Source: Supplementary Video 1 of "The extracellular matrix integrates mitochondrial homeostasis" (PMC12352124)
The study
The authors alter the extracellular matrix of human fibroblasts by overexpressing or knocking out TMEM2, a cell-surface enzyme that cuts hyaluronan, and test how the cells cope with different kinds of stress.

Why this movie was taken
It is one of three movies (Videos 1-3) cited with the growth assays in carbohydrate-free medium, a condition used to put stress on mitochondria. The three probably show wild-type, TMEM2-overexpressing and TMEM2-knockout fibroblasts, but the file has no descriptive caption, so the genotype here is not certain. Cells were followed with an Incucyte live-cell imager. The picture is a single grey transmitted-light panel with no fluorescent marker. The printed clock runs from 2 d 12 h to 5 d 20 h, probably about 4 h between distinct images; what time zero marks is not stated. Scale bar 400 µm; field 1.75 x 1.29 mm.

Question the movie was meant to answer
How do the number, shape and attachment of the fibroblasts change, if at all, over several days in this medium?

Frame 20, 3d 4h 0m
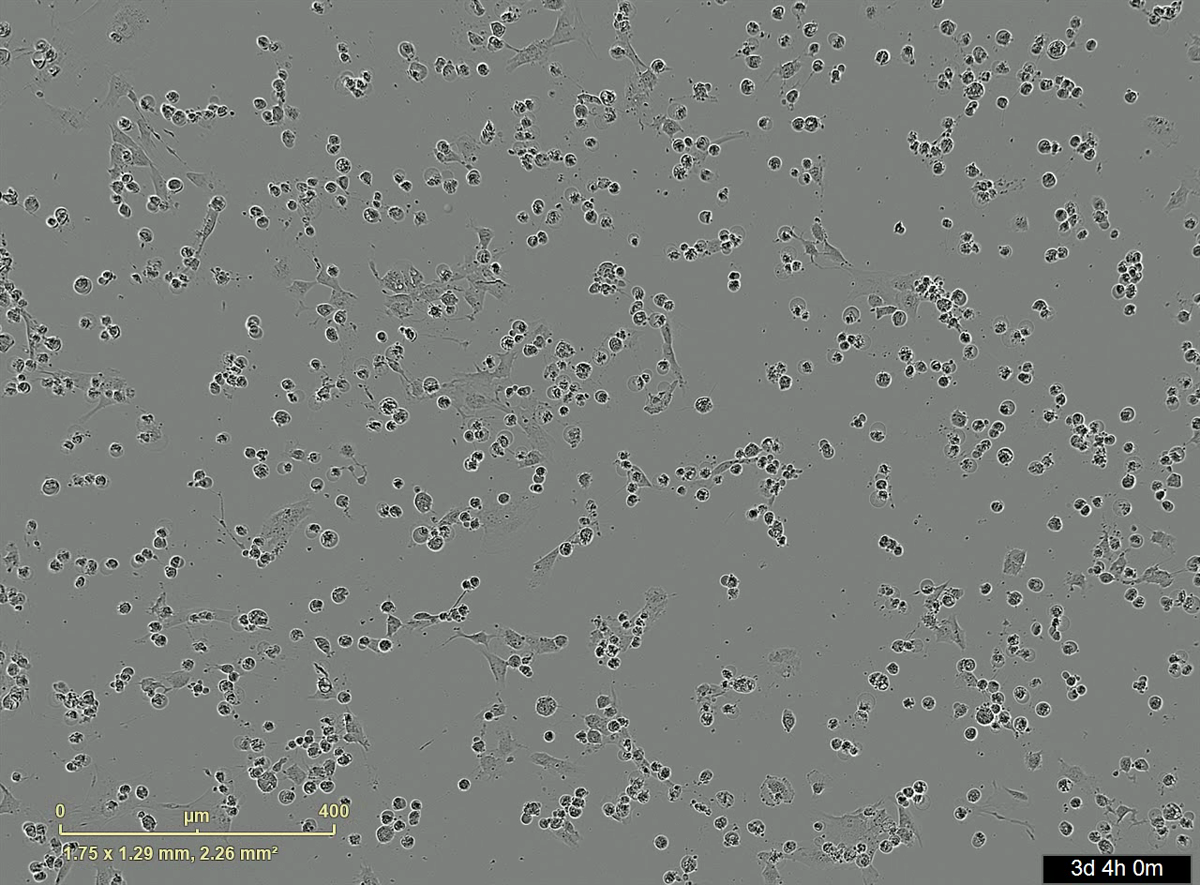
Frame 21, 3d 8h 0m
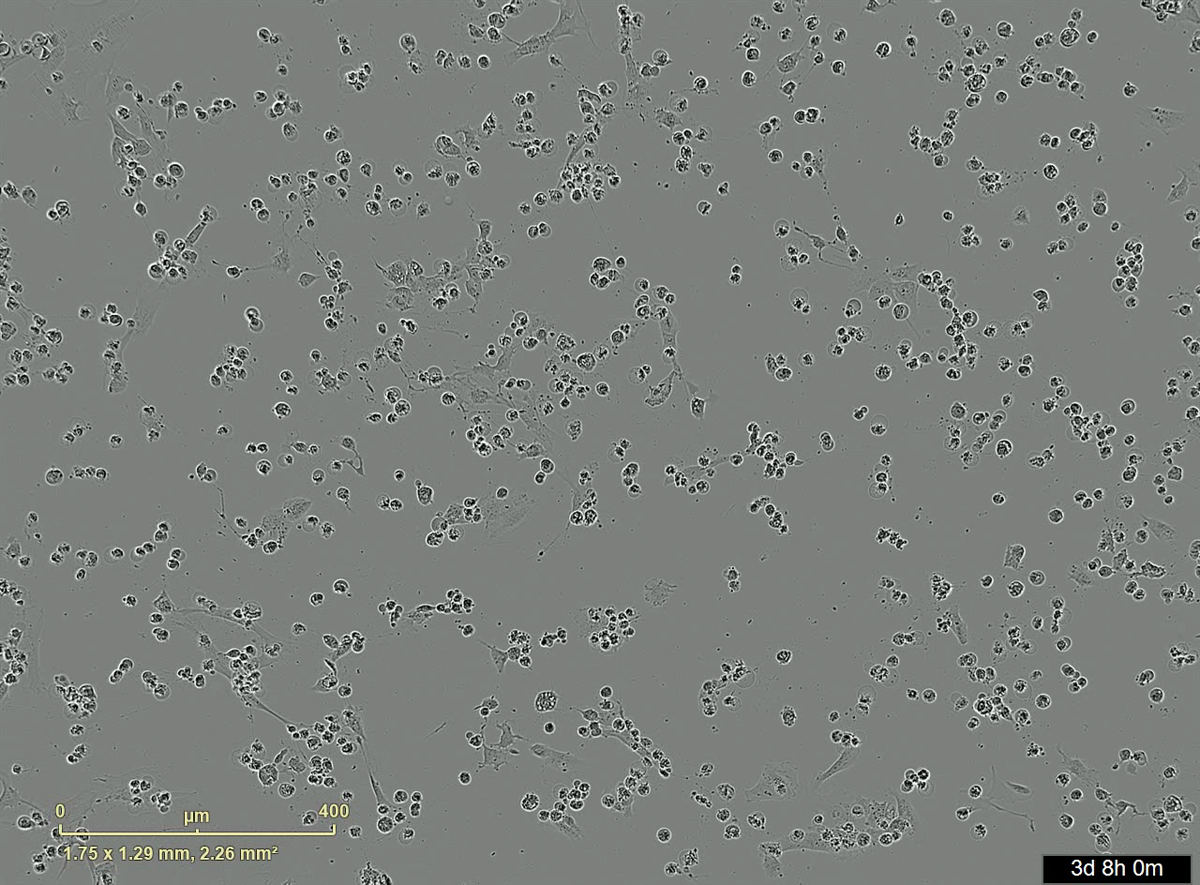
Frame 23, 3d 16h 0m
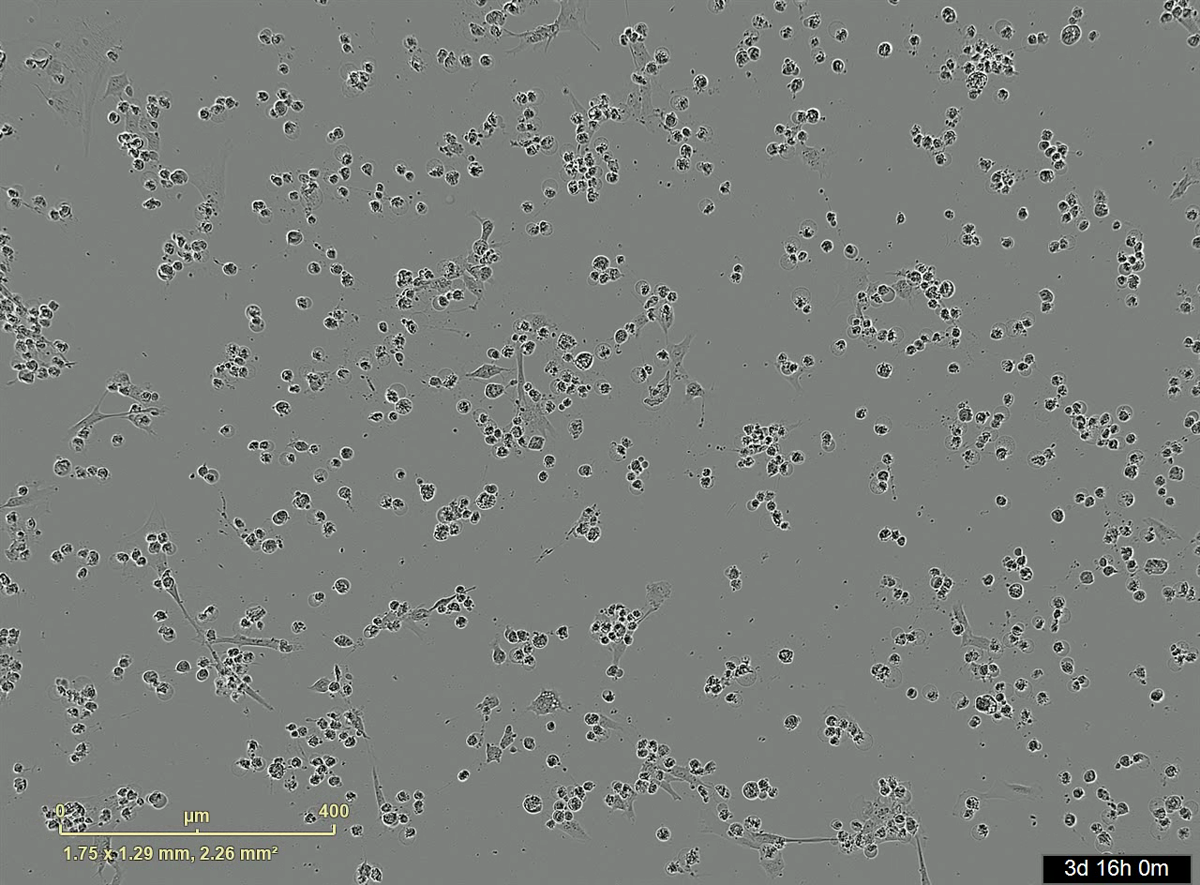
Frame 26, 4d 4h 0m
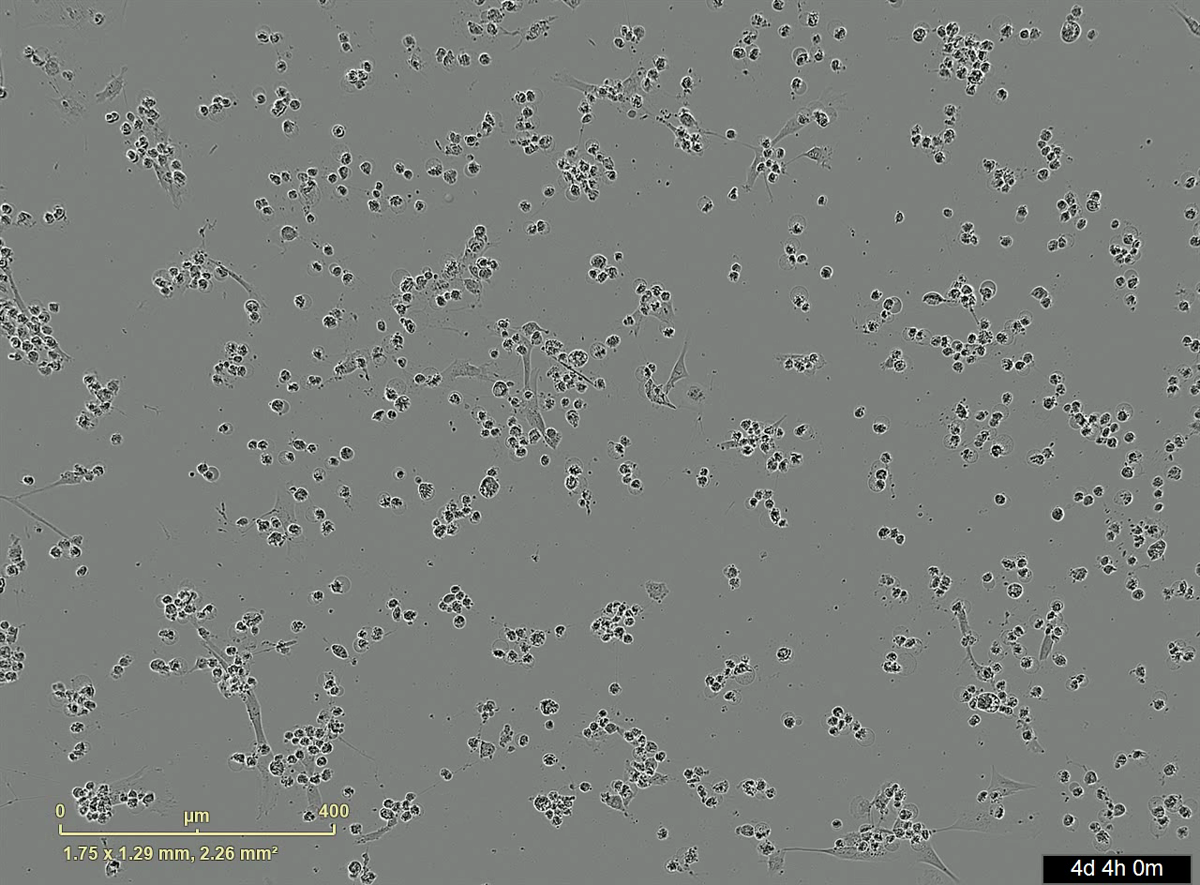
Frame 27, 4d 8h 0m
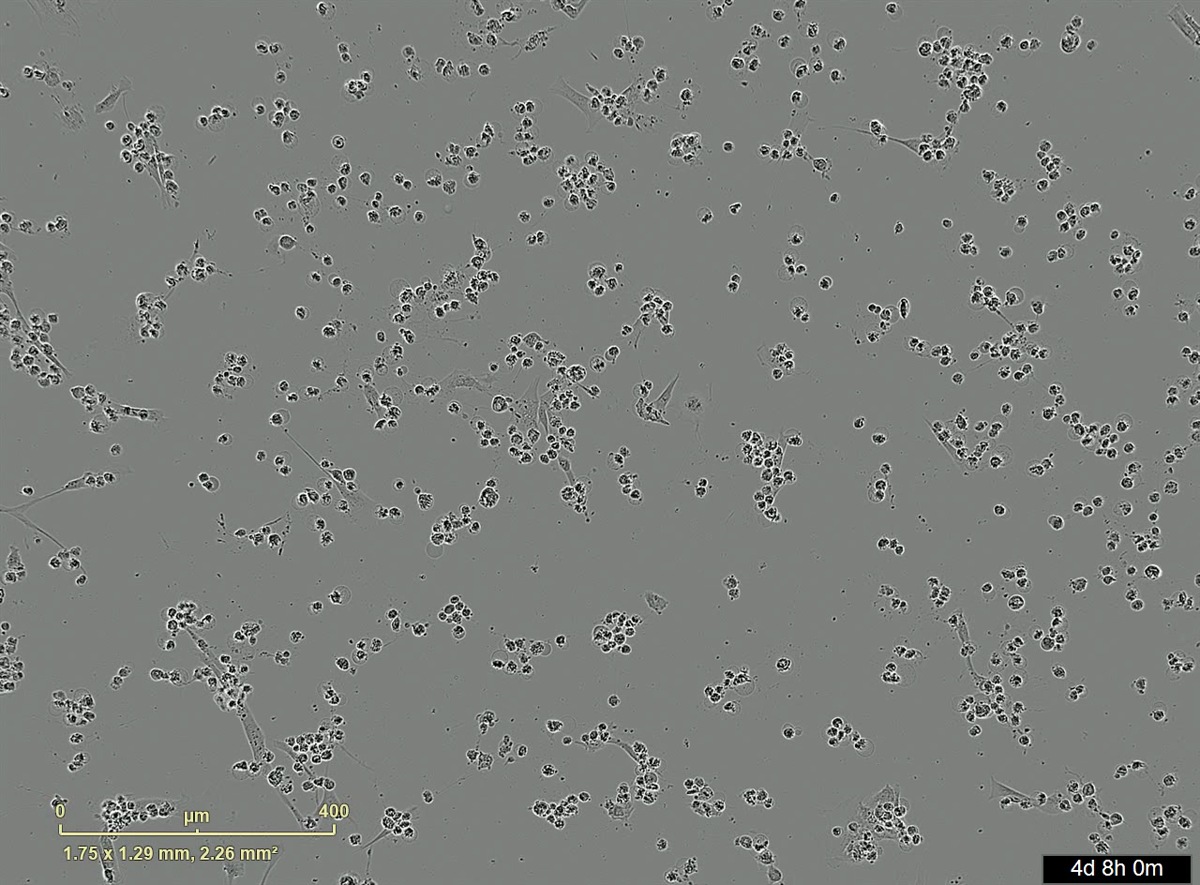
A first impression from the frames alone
Surviving fibroblasts sweep dead-looking cells into compact clusters. Seen: rounded bodies scattered over the field at 3d 4h are packed into discrete clusters by 5d 20h. Bodies touching a flat or spindle cell move, while many isolated bodies, including a doublet right of centre, keep their positions for days. That argues against drift or settling. Inference: survivors couple to the bodies through sticky surface or matrix, possibly hyaluronan, or are attempting corpse clearance. The background does not mention this behaviour.

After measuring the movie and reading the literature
Surviving skin cells move dead-looking neighbours into clumps
After most human fibroblasts in a sugar-free medium round up and look dead, the few that stay spread appear to drag or push round bodies they meet, and over three days the bodies gather into clumps, although not every touched body moves and some untouched-looking ones do.

First, what is missing. No viability dye, survivor-free culture or inhibitor exists here, and 4 h sampling hides the act of transport. My test of whether untouched bodies also cluster did not clear the claim: areas my spread-cell mask never reached clustered almost as much (touching neighbours 0.88 to 1.33, against 0.79 to 1.34 in visited areas). The mask misses thin spindle cells, so that test is weak.

In this movie, probably TMEM2-overexpressing fibroblasts, most cells round up within about 8-12 h around 2d8h-2d16h, leaving sparse spread survivors. The clumping is real: cluster size rises from 2.2 at 3d4h to 4.0 at 5d4h, then 3.8 at 5d20h, while a random layout falls from 1.8 to 1.5. Bodies were already mildly clustered at the start.

Survivors move at least some bodies. Of bodies static for 8 h, 24 of 55 moved or changed when a spread cell arrived, against 183 of 2,059 with none near; 31 of 55 contacted bodies stayed. Confident moves over 4 px occurred in 24.8% of near and 6.8% of far steps; the larger 58% against 19% includes template loss, which a crossing cell could cause. Shifting spread-cell positions by 32 h reduces but does not abolish the contrast, so part is regional. By eye, a spindle cell links two groups that then merge, and another leaves with a triplet while a briefly touched doublet stays. Drift and settling do not fit. Only 53 of 597 bodies were static throughout.

Gathering is also visible by eye in 1 of 2 other movies, Video 3, probably wild type; Video 2 cannot test it. I put transport by survivors at 75% as the main cause of clumping. Passive collapse and movement of still-living rounded cells remain possible contributors. Adhesion, hyaluronan and clearance are untested; gathering in the probable wild type and the low hyaluronan of the overexpressing line (Fig. 1B) make abundant hyaluronan an unlikely requirement.

The source paper plots confluency only (Fig. 1F/G). Its 5 d overexpression mask (Fig. S1J) shows islands resembling these clumps, so residual confluency may include dead-looking material (inference).

Astrocytes dragging and gathering corpses are published, as are amoebae assembling beads. What is left as new is the fibroblast case. Beads of similar size, phosphatidylserine masking, a viability dye and faster imaging would separate corpse handling from simple stickiness.

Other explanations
1. Drift, settling or swirl: below 5%. Neighbours in the same field stay still while others move; movement depends on current contact.
2. Passive collapse of dying cells on their neighbours: for, detected spread area falls from 9.7% to 1.9% between frames 17 and 22 and bodies already exceed random clustering at frame 20; against, clustering rises later and contact still matters in the last four steps (67% near vs 19% far). About 10% as main cause.
3. Rounded bodies are partly alive and crawl or re-spread: for, no viability marker, and 29 of 221 isolated far body-steps moved or changed; against, this is far below the near rate and missed thin cells explain several such cases. About 10% as main cause.
4. Efferocytosis (engulfment) accompanying transport: about 25% that a substantial share are ingested. For, bodies sit on and around cells; against, they remain discrete for days. Cannot tell; it does not compete with transport.
5. Segmentation or registration artefact: below 3% for the clumping itself, which is visible in raw frames; part of the 'moved' rates is template loss.

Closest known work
Nearest, opened: PMC3312890. After scratch injury, cultured astrocytes adhere to dead cells with processes, drag them to the cell body, gather them and engulf them. Same: living adherent cells gather whole corpses in time-lapse. Differs: non-migrating astrocytes, engulfment proven by confocal and electron microscopy; here migrating human fibroblasts, multi-body clumps, no proof of death or engulfment.
Opened: PMC6364505. Motile Dictyostelium carry inert particles by unspecific adhesion and, when the cells aggregate, assemble them into clusters. Different cells and cargo, and clustering follows chemotaxis.
Not opened, abstract only: PMC5691206, cell aggregates taking up and clearing microparticles; PMC5712531, fibroblasts long known to engulf apoptotic cells.
Left as new: only the case, fibroblasts moving rounded sibling cells into persistent clumps under carbohydrate-free stress. I found no paper on it in nine searches of titles and abstracts of open papers.

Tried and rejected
Phase correlation failed to register Video 3 (cumulative shift -302, -376 px), so no motion numbers are given for it. A first peak detector merged bodies within clumps and was replaced. The visited/unvisited comparison went against or failed to support the claim and is reported above; the mask misses thin cells. Body loss (597 to 463) was rejected as evidence of clearance because clumps overlap, bodies shrink and some may leave. Comparison of herding between genotypes was rejected: body and survivor numbers differ too much.

